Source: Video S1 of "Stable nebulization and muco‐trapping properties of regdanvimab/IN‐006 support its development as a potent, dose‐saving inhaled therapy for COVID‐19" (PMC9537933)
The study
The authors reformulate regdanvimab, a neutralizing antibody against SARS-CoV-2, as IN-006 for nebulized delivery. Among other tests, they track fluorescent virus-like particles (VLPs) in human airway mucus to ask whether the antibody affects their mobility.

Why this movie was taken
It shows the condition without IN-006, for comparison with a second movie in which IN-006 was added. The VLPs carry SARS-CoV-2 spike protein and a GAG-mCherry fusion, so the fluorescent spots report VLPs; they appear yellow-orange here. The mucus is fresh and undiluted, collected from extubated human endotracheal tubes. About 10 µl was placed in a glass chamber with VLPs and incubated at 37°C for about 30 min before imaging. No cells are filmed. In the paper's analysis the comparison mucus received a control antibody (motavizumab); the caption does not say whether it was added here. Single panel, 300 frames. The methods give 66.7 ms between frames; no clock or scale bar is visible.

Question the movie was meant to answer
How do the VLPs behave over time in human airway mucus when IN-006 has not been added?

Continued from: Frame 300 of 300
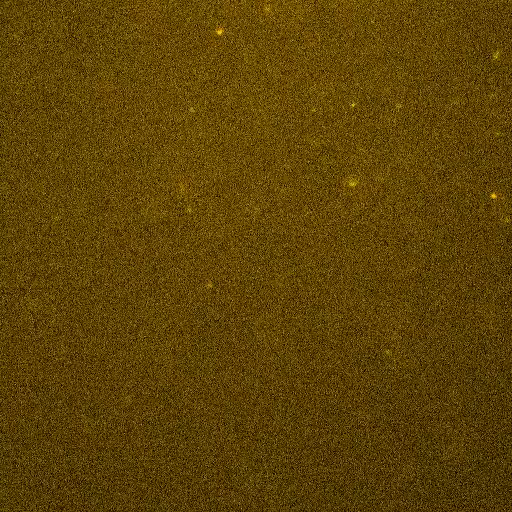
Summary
Airway mucus is a hydrated mucin mesh. Particles smaller than its pores can diffuse through the fluid unless they adhere to the strands or become tethered, for example by antibody. Here, spike-bearing VLPs marked by GAG-mCherry were dispersed from the start, and many moved independently within the first second. Neighbours drew apart or moved in opposite directions, and tracked spots share no common motion, so thermal motion fits better than bulk flow. The brightest particle spread into a halo by about 2.5 s, refocused briefly near its first position at about 3.9 s and spread again by 4.4 s, suggesting depth motion in a limited space. Between about 8.8 and 11 s a different VLP travelled left across mid-field, then stayed local until 13.3 s. It overlapped another VLP at about 14 s, and the two separated again within about half a second. High in the field, a small VLP held one site from about 4 to 11 s; the site emptied briefly, and a VLP held nearly the same place from 11.5 s to the end. Roaming and restrained VLPs coexisted throughout, with no progressive arrest. Tight pores and weak mucin adhesion both remain possible causes of restraint.

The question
Without IN-006, many VLPs keep diffusing in this mucus for 20 s, while a minority stay local. Among spots that could be followed, squared displacement grows almost in proportion to time up to one second, and it is the same in the first, middle and last thirds, which argues against gradual trapping. Rapid diffusion without added antibody agrees with earlier tracking of such VLPs in human airway mucus (PMC11256170). Independent motion is visible in frames 1–16 and 138–167. Loose confinement with depth excursions shows in frames 43–67 and 248–300, and near-stationary VLPs in frames 210–300. In the second movie, with IN-006, spots move only about a tenth as far per frame and most stay put for 20 s, as expected if antibody tethers them. That is one field against one field, with many more spots in the second. Rapid loss of focus also breaks many paths here, which favours slow particles in long tracks, identities after a gap are uncertain, and without a scale bar I cannot give diffusion rates. One field cannot represent all donors, and the presence of control antibody is unknown.

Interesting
1. Close neighbours differ in mobility, as when one VLP stayed put while another moved toward it (frames 43–56). The gel may have uneven pores or adhesive patches. I am confident of the difference, not its cause. Spike-free VLPs and size-matched, mucoinert beads tracked in the same fields would separate adhesion from pore size.

2. Several VLPs blur and refocus near the same lateral position, suggesting loose cages, possibly taller than wide. I am moderately confident of caging; exchange between particles could mimic some returns, and cage shape is a guess. Fast three-dimensional tracking would test this.

3. Some sites hold a spot for many seconds. The small VLP high in the field stays from frame 59 to about 164; two spots then draw apart, the site is empty at about 171–172, and a spot sits nearly there from 173 to 300. Overlaying all frames also shows roughly a dozen faint spots and defocused rings that stay put for the whole movie, including the faint one beside the early brightest particle. Their differing focus suggests several depths, so not all can be resting on one glass surface. I am confident that they stay, but some may be debris rather than VLPs, and whether the high site recaptured one VLP or took a second is unknown. Longer single-particle tracking with labelled mucins, before and after mucin-glycan removal, could distinguish these, provided gel structure is checked.

